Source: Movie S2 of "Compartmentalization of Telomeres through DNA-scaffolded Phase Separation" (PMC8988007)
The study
The authors test the physical nature of human telomeres and their shelterin proteins, using live-cell imaging, optogenetics and purified components.

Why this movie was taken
Telomeres were marked and linked to a light-controlled tool (Corelet) designed to bring neighbouring telomeres into contact. Cells express FUSN-miRFP-TRF1 (TRF1 binds telomeric DNA), NLS-GFP-iLID-ferritin cores and FUSN-mCherry-sspB; blue light makes iLID bind sspB, intended to drive FUSN assembly. Magenta spots are presumably telomeres (miRFP); any second colour is presumably FUSN-mCherry-sspB, but no label confirms this. Two panels show two separate recordings; the cells are probably U2OS (hTERT-RPE1 was also used). The stated protocol is 15 s before activation, 6 min of patterned blue light over two telomeres, 4 min on a smaller region between them, then 10 min without blue light, with images every 5 s. Printed clock (min:s) 00:00 to 20:25; scale bar 2 µm.

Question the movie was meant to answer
How do the targeted telomeres behave, in position, number and brightness, during blue-light activation and after it is switched off?

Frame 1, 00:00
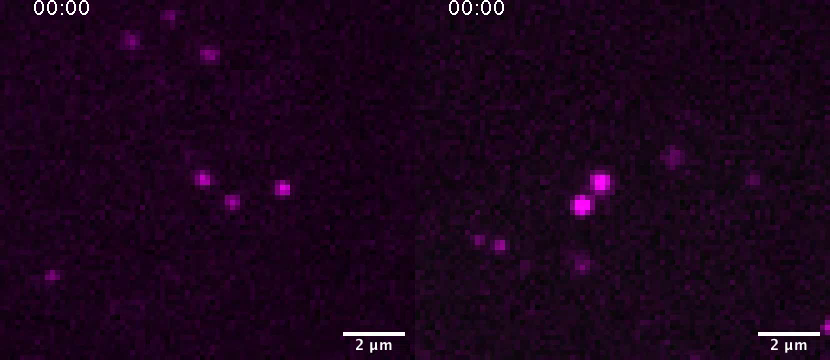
Human chromosome ends carry TTAGGG repeats coated by shelterin, and TRF1 binds the double-stranded repeats directly, so FUSN-miRFP-TRF1 gathers many copies at each telomere. Each telomere is tethered to its chromosome and normally only jiggles within a small volume of chromatin, so neighbours rarely merge. The fused FUSN, a disordered and self-associating domain, makes each telomere a potential seed. Under blue light, iLID on the ferritin cores should capture FUSN-mCherry-sspB, creating multivalent particles that can condense with the FUSN already at telomeres. The experiment asks whether such a bridge can pull two telomeres together, and whether they stay joined once iLID lets go in the dark.

Now, before activation, the system is at rest. The TRF1 marker sits in compact, separate puncta over a dim nucleoplasm, and no second-channel assembly is visible, as expected if the cores are still unloaded. In the right-hand cell, two especially bright telomeres lie about 1 µm apart, close but resolved; in the left-hand cell, two are about 1.2 µm apart with a third nearby. These are probably the targets. The uneven brightness probably reflects repeat length and bound TRF1, as U2OS telomeres vary widely in length, although fainter spots may simply be out of focus.

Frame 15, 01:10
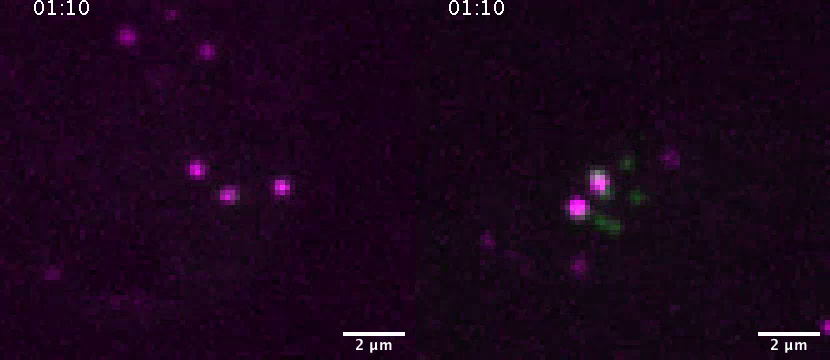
Blue light has now loaded the cores, and FUSN is condensing locally in both cells. iLID recruits sspB with a half-time of about 5 s in other cells (PMC10393062). Here FUSN first rises above background at 00:30–00:35, some 15–20 s into the scheduled illumination, and is plain only by 00:45–00:50, so the extra delay probably reflects nucleation and growth. In the right-hand cell, the presumed FUSN-mCherry-sspB signal rises first and fastest on the upper of the two bright telomeres. The lower partner follows within about 10 s and by 01:10 carries roughly two-thirds as much, on the side facing away from its neighbour. Several small bodies up to about 1 µm away also appear by about 00:40–01:00. TRF1-bound FUSN thus probably seeds condensation, but the loaded cores also nucleate without a visible telomere.

The left-hand cell responds more weakly, perhaps because it has fewer cores or less FUSN. Its signal marks the middle and third telomeres, while the first gains only a trace, so the middle and third, about 1.8 µm apart, are more likely the targets than the pair I first suggested.

Neither pair has drawn closer: the condensates are forming, but do not yet bridge the telomeres.

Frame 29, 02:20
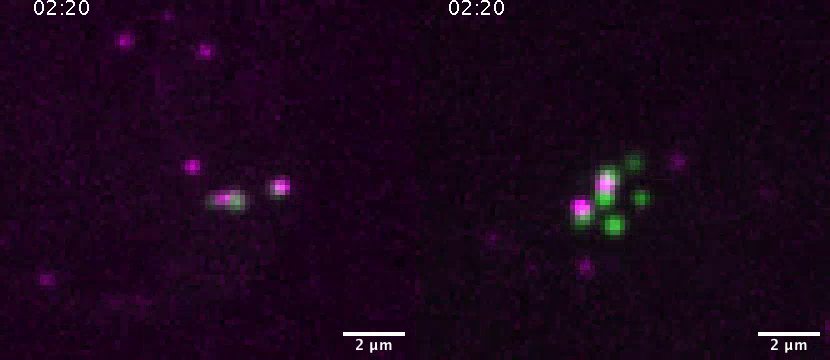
The FUSN condensates are now growing and wetting the telomeres, but they are not yet pulling them together. In the right-hand cell, the two small bodies beside the lower telomere become one round body by 01:20, which fits liquid-like coalescence, though one could have dissolved or left focus. That body and the two other free ones then brighten, probably by recruiting more loaded cores and FUSN. The caps on both bright telomeres grow alongside them.

FUSN collects at the telomeres' edges, on both ends of the upper one but on the far side of its partner. These differing sides argue against a simple channel offset and suggest partial wetting of a compact TRF1-rich core. The pair stays about 1.0–1.1 µm apart, probably held by chromatin.

In the left-hand cell, FUSN flanks the middle telomere and overlaps the third, while the first shows no more than a trace, supporting the revised target pair. They sit about 1.8–2.0 µm apart, without a continuous bridge.

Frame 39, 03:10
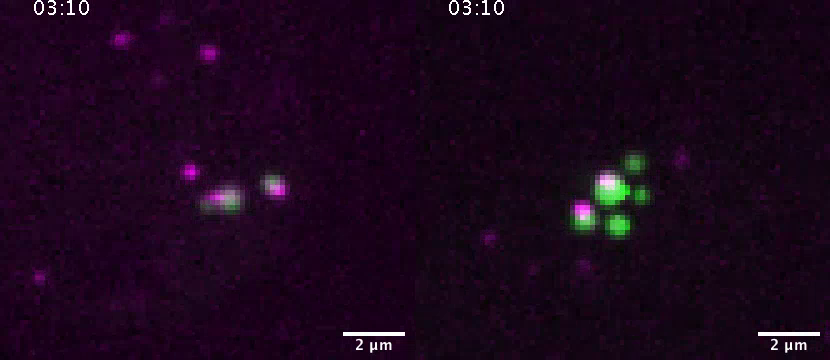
The FUSN condensates are now fusing on the telomeres as liquids do, although the telomeres themselves have not come together. In the right-hand cell, the caps at opposite ends of the upper telomere are still two at 02:50, form one elongated body at 02:55 and a rounder one at 03:00. The TRF1-rich core hardly moves while this happens and ends up on the body's rim, so the FUSN flowed around it. Coalescence driven by surface tension is the likeliest explanation. The core stays compact and distinct, supporting partial wetting.

From 03:00 this body also carries a sharp point toward the nearest free condensate. The point's edge is too abrupt for the optics and it has no matching miRFP signal, so it is probably a detector overload mark from bright mCherry rather than FUSN reaching out. The free condensate remains separate. The lower telomere keeps its own cap, and the pair sits about 1.2 µm apart, no closer than before.

In the left-hand cell, FUSN has grown on the middle telomere and now lies on the partner-facing side of the third. That favours a future bridge, but they remain about 2 µm apart.

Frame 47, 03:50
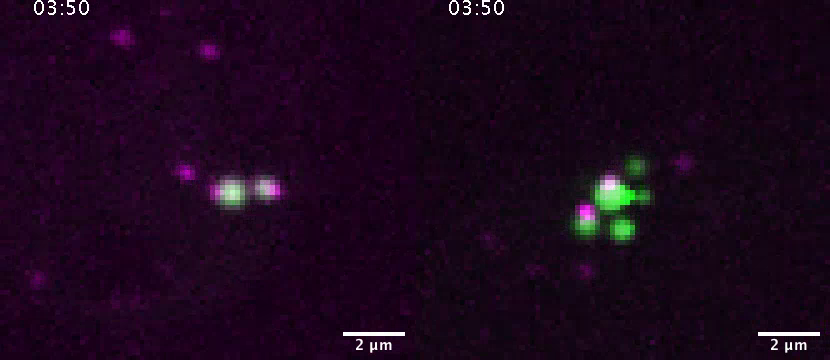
The FUSN condensates in the left-hand cell are closing the gap between the two telomeres, while the TRF1-rich cores have barely moved. On the middle telomere, the small outer FUSN cap disappears over about 20 s and one rounder, brighter body remains, with TRF1 on its outer rim. This repeats the cap coalescence seen in the other cell, though more slowly; loss of the small cap by dissolution is also possible.

Both FUSN bodies now lie between the cores. Their centres draw from about 1.5 to 1.1 µm apart, whereas the cores remain roughly 1.9 µm apart, probably because chromatin anchors them. A dim notch still separates the bodies, so surface tension cannot yet be pulling across a clear bridge. Growth and reorientation probably bring them together. The bare first telomere does not join them.

In the right-hand cell, the upper FUSN body keeps brightening. Its pointed side now reaches the small free condensate, but the point is probably detector overload and grows with brightness, so it is no evidence of contact. The telomere pair stays about 1.2 µm apart.

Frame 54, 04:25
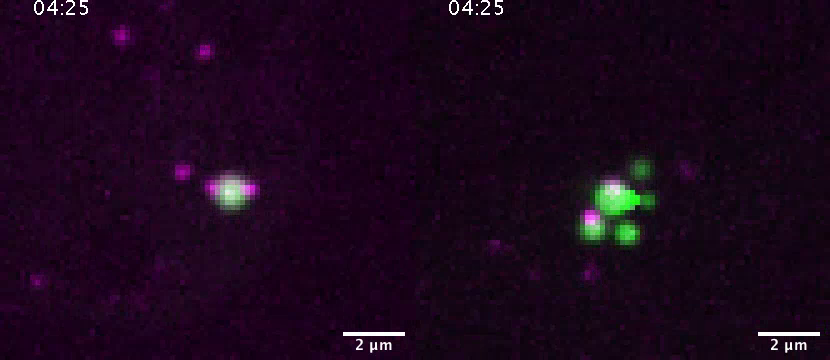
The left-hand cell's FUSN condensates have fused and pulled the two telomeres closer, so the light-made droplet now acts as a mechanical bridge. At 04:00 the FUSN bodies were still distinguishable and their TRF1-rich cores sat about 1.9 µm apart. By 04:10 they form one elongated body, and within the next 5–10 s this rounds up as the cores settle about 1.2 µm apart.

Such rapid rounding is liquid-like: shrinking surface area probably generated the capillary pull, carrying the wetted telomeres with it. The third telomere did most of the moving, about 0.6 µm relative to the bare first telomere, while the middle one shifted little. Perhaps the smaller droplet was drawn into the larger one, or the third telomere's chromatin yields more easily. The bare first telomere stays put, arguing against general nuclear motion.

The cores remain separate at opposite edges of the droplet, so the telomeres are bridged, not merged. Weaker miRFP signal also fills the droplet between them, either TRF1 fusion entering the FUSN phase or mCherry bleed-through. In the right-hand cell, the pair stays about 1.2 µm apart and its FUSN bodies remain unfused.

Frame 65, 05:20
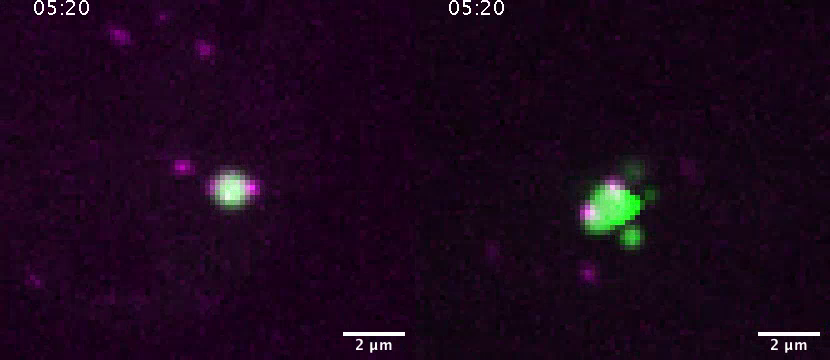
The right-hand cell has now joined its two telomeres with one FUSN droplet, which has drawn them together only slightly. The lower telomere's FUSN body first brightens by about a quarter between 04:45 and 04:50, perhaps by absorbing a neighbouring condensate from outside the focal plane, although detector overload exaggerates its sudden pointed shape. It then fuses with the upper body between 05:10 and 05:20. The lower TRF1-rich core, previously between the two bodies, ends up on the shared droplet's outer rim. The core itself hardly moves: the FUSN flowed past it into the shared droplet, while partial wetting and chromatin tethers probably held it in place. The pair goes from about 1.2 to 1.1 µm apart. Bridging alone therefore brings much less approach here than in the other cell: the droplet's size and the cores' positions on it also matter.

The small free condensate near the upper body remains separate. Another dims abruptly at about 05:05, dissolving or leaving focus.

In the left-hand cell, the droplet stays compact. The middle telomere's core is hard to distinguish at its edge because miRFP signal fills the droplet almost as brightly, which does not show that the cores have merged.

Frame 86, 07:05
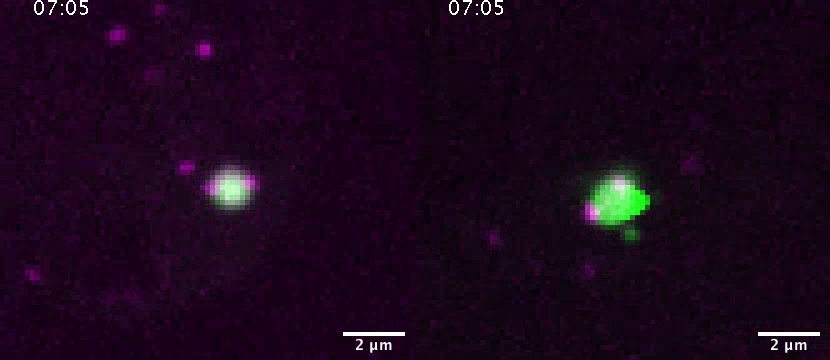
The right-hand cell's new droplet briefly draws its telomeres closer, then lets them spread again. They go from about 1.1 µm at 05:20 to 1.0 µm by 05:25–05:55, probably as the fused FUSN rounds up, and are back near 1.2 µm by 07:05. Chromatin tethers, continued FUSN uptake or rotation could each return them. The free condensate near the upper telomere stays separate through 06:55 and is gone by 07:05, when a dim FUSN cap covers that telomere and its TRF1-rich core has shifted outward slightly. This suggests late coalescence, with chromatin or a focal offset perhaps having kept the bodies apart.

The free condensate below dims and shrinks gradually, and the faintest one fades away. Ostwald ripening, in which small bodies lose material to a larger one, could explain this, as could focal drift. The decline begins before the scheduled 06:15 narrowing of the light, so that step cannot be the only cause.

In the left-hand cell, the droplet stays round, still gains FUSN, and the middle telomere's core is again visible on its edge, opposite the third. The cores are joined but unmerged, about 1.2–1.4 µm apart, which fits capillary pull balanced by tethers and by the droplet filling the space between them.

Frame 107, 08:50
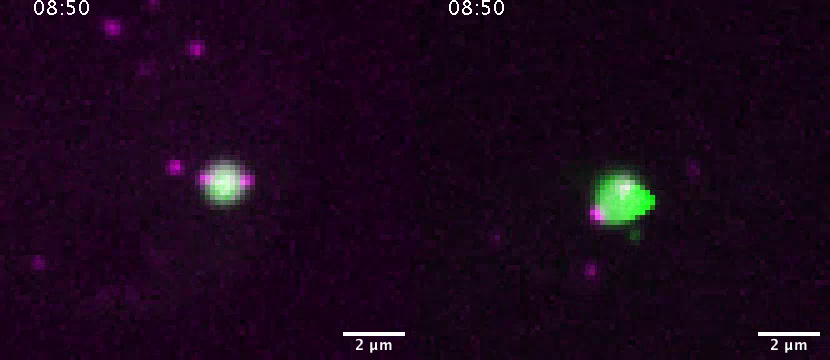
Both FUSN droplets now hold a near-steady state, keeping their telomeres bridged but unmerged. The TRF1-rich cores stay on the droplet surfaces, about 1.3–1.4 µm apart in the left-hand cell and 1.2–1.3 µm in the right. The schedule places this interval within the narrowed illumination, so light between the telomeres seems enough to keep iLID loaded with sspB and maintain each bridge. The left-hand droplet even gains nearly a tenth more FUSN, and its cores have spread slightly since the bridge first rounded up, as expected of telomeres seated on a growing droplet.

In the left-hand cell, the droplet and both cores shift together, while the surrounding telomeres also move, so nuclear drift or slight rotation is likelier than pulling. The bare first telomere remains about 1 µm from its nearest core and gains no FUSN.

In the right-hand cell, the dim cap over the upper telomere blends into a smoother droplet outline, supporting late coalescence. The droplet's pointed side is probably the detector overload mark rather than a shape imposed by chromatin. The last free condensate keeps fading, consistent with dissolution outside the smaller lit area or ripening.

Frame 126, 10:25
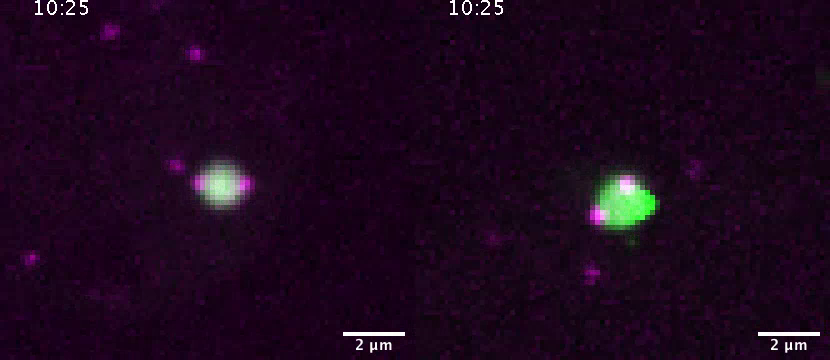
The light-made FUSN bridges hold through the end of the narrowed illumination, and neither has yet come apart. By the schedule, blue light stopped at about 10:15, so the current frame is only some 10 s into the dark. iLID–sspB reversal takes tens of seconds in other systems, so many cores are probably still loaded.

In the left-hand cell, the droplet appears slightly larger and its TRF1-rich cores sit about 1.4–1.5 µm apart rather than 1.3 µm. Continued FUSN uptake could spread telomeres seated on the surface, although the change is near the resolution limit. The droplet looks duller at 10:25, but similar dips occurred under light, so this is not secure evidence of dissolution.

In the right-hand cell, the upper core stands out more against the FUSN, perhaps through early FUSN loss or a slight rotation. The pair stays about 1.3–1.4 µm apart, and the last free condensate is nearly gone. The bare first telomere in the left-hand cell remains excluded, dimming slightly through bleaching or focal drift.

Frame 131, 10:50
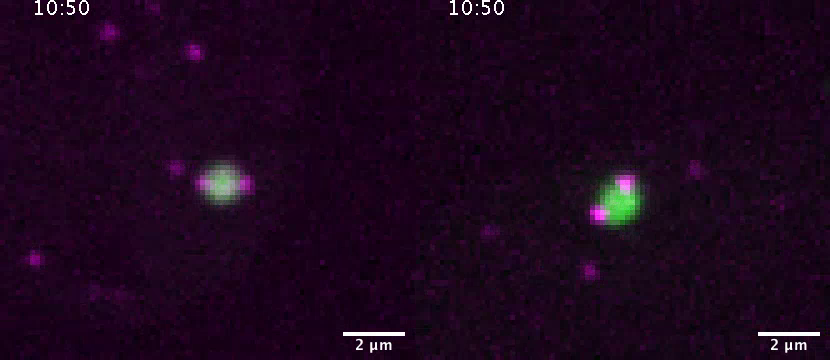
Both FUSN droplets are now dissolving in the dark, while the telomeres they joined remain bridged. With blue light off by schedule, iLID probably reverts and releases sspB, with a half-time of about 20 s in other cells (PMC10393062), so the cores lose the FUSN valency that held the condensate together. The left-hand droplet has lost nearly half its FUSN signal by 10:50, which makes the dulling at 10:25 more likely to have been early dissolution; it dims more than it shrinks. In the right-hand cell the droplet's pointed side disappears, mostly by 10:40–10:50. That point was probably detector overload, so its loss reports falling FUSN brightness rather than retraction of one side; the body left beside the telomeres is rounder and also smaller. The last remnant of the free condensate disappears too.

Neighbouring telomeres stay visible in both cells, so focal drift alone is an unlikely cause.

The TRF1-rich cores persist and stand out more as FUSN leaves. They sit about 1.3 µm apart in the right-hand cell and 1.4 µm in the left, perhaps slightly closer, but within measurement error. Neither pair has yet separated or merged.

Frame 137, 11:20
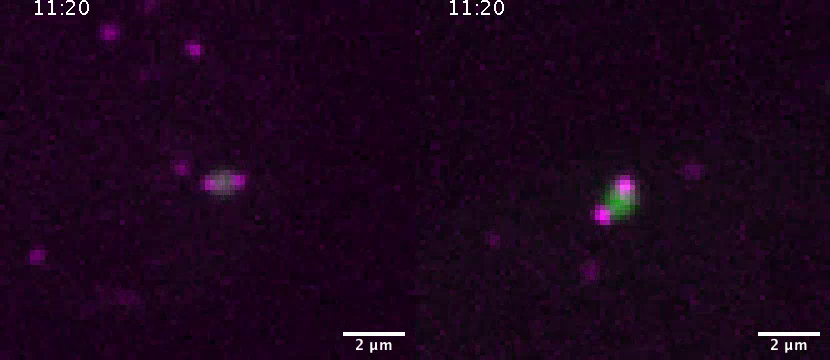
The dissolving FUSN droplets still hold both telomere pairs and, in the left-hand cell, appear to be reeling the telomeres in. There, most of the droplet is lost by 11:00, leaving a thin FUSN band between the TRF1-rich cores, which go from about 1.4 to 1.0 µm apart. A shrinking droplet that still wets both cores would draw them inward by capillarity, which strengthens the slight approach I had put within error. Part of this may be only apparent, because FUSN signal previously masked the cores' inner sides. The bare first telomere stays about 1 µm from its nearest core, as expected if only wetted telomeres are pulled.

In the right-hand cell, the larger droplet dissolves more slowly, mostly from the side away from the telomeres, and its pair closes only to about 1.2 µm. The last FUSN in both cells lies between the cores, where TRF1-bound FUSN probably stabilises it. Neither pair has merged.

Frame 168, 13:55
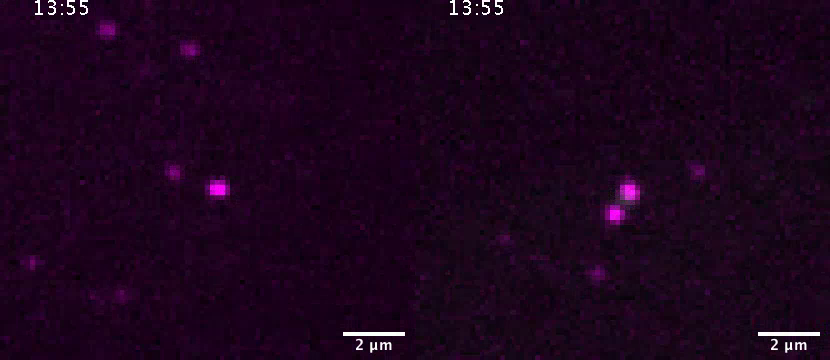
The left-hand cell's two telomeres have now come together into one TRF1 focus, and this happens in the dark as the FUSN between them dissolves. By 11:45 only a thin FUSN remnant is left and the cores sit about 0.5–0.6 µm apart. By 12:10 they form one bright, slightly elongated spot, which is more compact by 13:55, when no FUSN is visible. The droplet thus probably acted as both tow and spacer: shrinking, it drew the cores inward, and its loss let TRF1-rich surfaces touch. True coalescence would fit the rounder, brighter focus, but two telomeres touching below optical resolution would look similar. The bare first telomere is left about 1.5 µm away, so its neighbour was pulled off rather than the region contracting.

In the right-hand cell, the pair closes from 1.2 to about 0.85 µm by 12:40, then stalls while a faint FUSN remnant between the cores slowly fades. Chromatin tension probably balances the weakening pull there. The two cores remain distinct.

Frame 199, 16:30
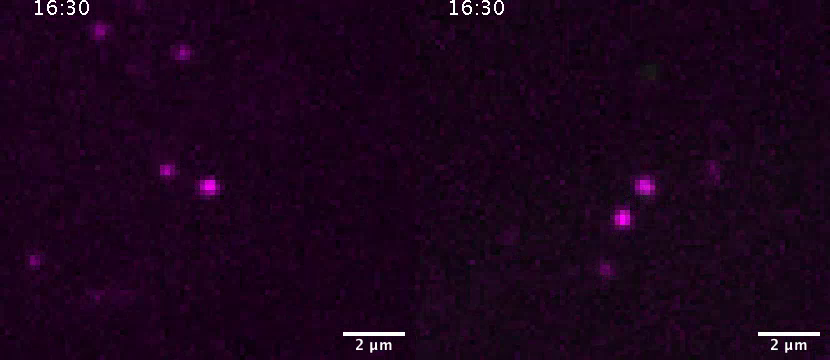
The two cells now reach opposite outcomes in the dark. In the right-hand cell the telomere pair parts as its FUSN bridge fails. The faint remnant between the TRF1-rich cores holds them about 0.85–0.9 µm apart through 14:45, though it is already fading, and is undetectable by about 15:45. The cores part in step with this loss, from about 14:50 to 16:05, and reach about 1.25 µm, the spacing they held under light but wider than their 1.0 µm at rest. Neighbouring telomeres do not spread comparably, so nuclear drift cannot explain this. Chromatin, stretched by the bridge, probably recoiled as the bridge weakened, which supports the balance of forces I suggested earlier.

In the left-hand cell the joined telomeres remain one bright, compact TRF1 focus, more than four minutes after coming together and with no FUSN visible. Contact between TRF1-rich surfaces therefore seems to outlast the light-made tether, perhaps through liquid-like cohesion, shelterin crosslinks or FUSN on the TRF1 fusion, although two unresolved telomeres remain possible. The right-hand cores, still resolved at closest approach, probably never made such contact. The bare telomere stays separate.

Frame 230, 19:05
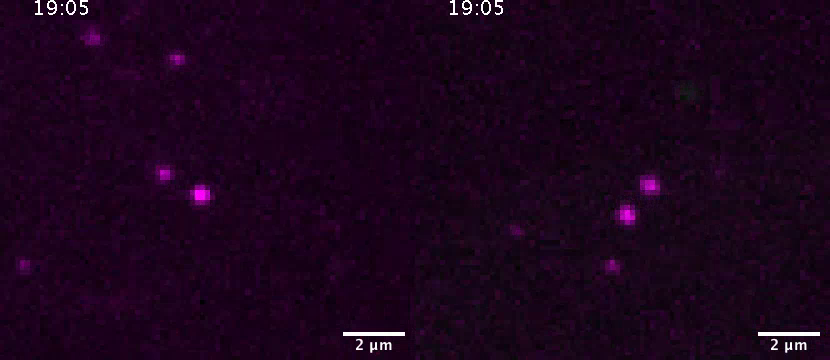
Both cells hold the outcomes they reached earlier, so each telomere arrangement is now stable without the light-made FUSN bridge. In the left-hand cell the joined telomeres remain one compact, bright TRF1 focus, about seven minutes after coming together. The bare neighbour meanwhile wanders between about 1.4 and 1.7 µm away, so local chromatin is still moving, yet the focus never visibly splits. That persistence favours cohesion between the TRF1-rich surfaces, by liquid-like fusion, shelterin contacts or lingering FUSN–FUSN attraction on the TRF1 fusion itself. It still cannot distinguish mixing from two telomeres held below optical resolution.

In the right-hand cell the unbridged pair fluctuates around 1.1–1.25 µm, neither closing again nor spreading further. The recoil therefore seems complete, with chromatin tethers probably setting that spacing. No FUSN reappears on any telomere. The slow shared shifts of neighbouring telomeres are probably nuclear drift.

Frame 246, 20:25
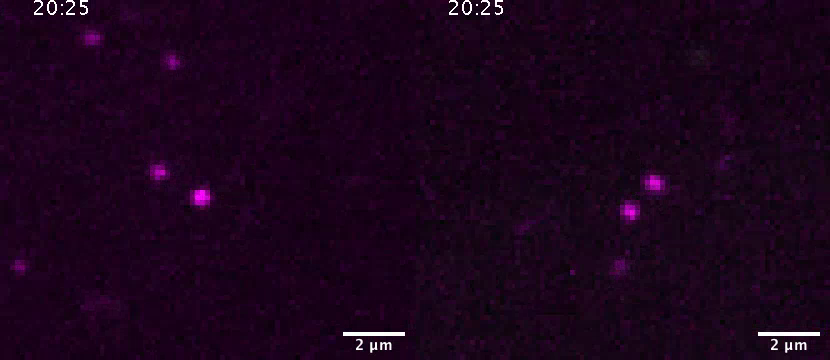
Nothing new happens in either cell, so the recordings end with both outcomes holding about ten minutes after the scheduled end of blue light. In the left-hand cell the joined telomeres remain one bright, compact TRF1 focus, more than eight minutes after coming together. Their bare neighbour briefly dims around 19:20–19:30 and recovers, probably by moving slightly out of focus, and ends about 1.6 µm away. The focus stays whole through this local motion, so whatever holds it, TRF1-surface cohesion or residual FUSN attraction, no longer needs the light-made bridge. Its summed TRF1 signal about equals that of the two separate telomeres before light, so both are probably in the focus and neither was lost from view. Such a sum cannot show whether they mixed or merely touch.

In the right-hand cell the pair stays resolved at about 1.2 µm, slightly wider than its 1.0 µm before activation, with no FUSN between the cores. Together the cells suggest that bridging alone is reversible, and that lasting union probably requires the TRF1-rich surfaces to touch before the bridge dissolves, although two recordings cannot establish this.

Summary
TRF1 concentrates the self-associating FUSN domain at telomeres, and blue light links FUSN-mCherry-sspB to ferritin cores, making multivalent condensates. FUSN rose from about 00:30 and was plain by 00:45–01:10, on telomeres and as free bodies; these grew, coalesced and partly wetted the TRF1-rich cores. In the left-hand cell, two FUSN bodies fused at 04:05–04:10. The droplet then rounded, probably by capillary force, and the telomeres closed from about 1.9 to 1.2 µm, before spreading to about 1.5 µm as the droplet grew. In the right-hand cell, fusion at 05:10–05:20 bridged the telomeres and drew them only briefly from about 1.2 to 1.0 µm, after which they returned to about 1.25 µm. Both bridges persisted until the light ended, by schedule at about 10:15, with the cores on the droplet surfaces.

In the dark, the droplets dissolved as iLID presumably released sspB; the left-hand one had lost about half its FUSN by 10:50–10:55. The left-hand telomeres were drawn together, becoming one focus by 12:10 that lasted until 20:25. The right-hand telomeres closed to about 0.85 µm, then parted at about 14:50–16:05 as the last FUSN faded, probably recoiling on stretched chromatin.

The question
The movie largely answers this. During light, targeted telomeres became bridged by FUSN but remained two per cell (08:50). Only the left-hand pair clearly approached, from 1.6–1.7 µm at 00:00 and 1.9 µm at 04:00 to 1.2 µm, then about 1.5 µm at light-off. In the dark it became one compact TRF1 focus (11:20 to 12:10, persisting to 20:25). The right-hand pair stayed two, ending about 1.2 µm apart, slightly wider than the 1.0 µm at 00:00. The left-hand focus carries about the summed TRF1 signal of the two original telomeres, so both are probably in it. Telomere brightness during light is not readable, because miRFP signal also fills the droplets, as recruited TRF1 fusion or mCherry bleed-through. True coalescence is not proven, since touching telomeres would also look like one spot of summed brightness.

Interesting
1. TRF1-rich cores stay on the FUSN droplets' surfaces although both contain FUSN; in the right-hand cell FUSN even flows past a core that hardly moves. This could mean limited miscibility, or chromatin holding the cores outside. I am fairly sure of the arrangement and unsure of the cause. Mixing purified TRF1–telomeric DNA condensates with FUSN Corelets, without chromatin, would separate these, and a bleed-through control would show how much TRF1 enters the droplet.

2. The final approach occurs while the droplet dissolves, suggesting that it acts as both tow and spacer: cores spread as the left-hand droplet grew and closed as it shrank. Confidence is moderate, as closure is seen in both cells but union in only one. Varying the dissolution rate, with faster or slower-reverting iLID variants or dimming light, while tracking the cores in 3D, would test this.

3. Union persists without visible FUSN only where the cores apparently touched, while the other pair recoils. Contact may trigger lasting cohesion opposed by chromatin tension. A companion movie of the study, with iLID rather than FUSN fused to TRF1, also shows two telomeres becoming one lasting focus as the droplet shrinks, so FUSN on TRF1 is probably not required. Confidence is low with so few cells. Super-resolution imaging, photobleaching half the focus, and chromatin softening could distinguish mixing, crosslinking and tether effects.

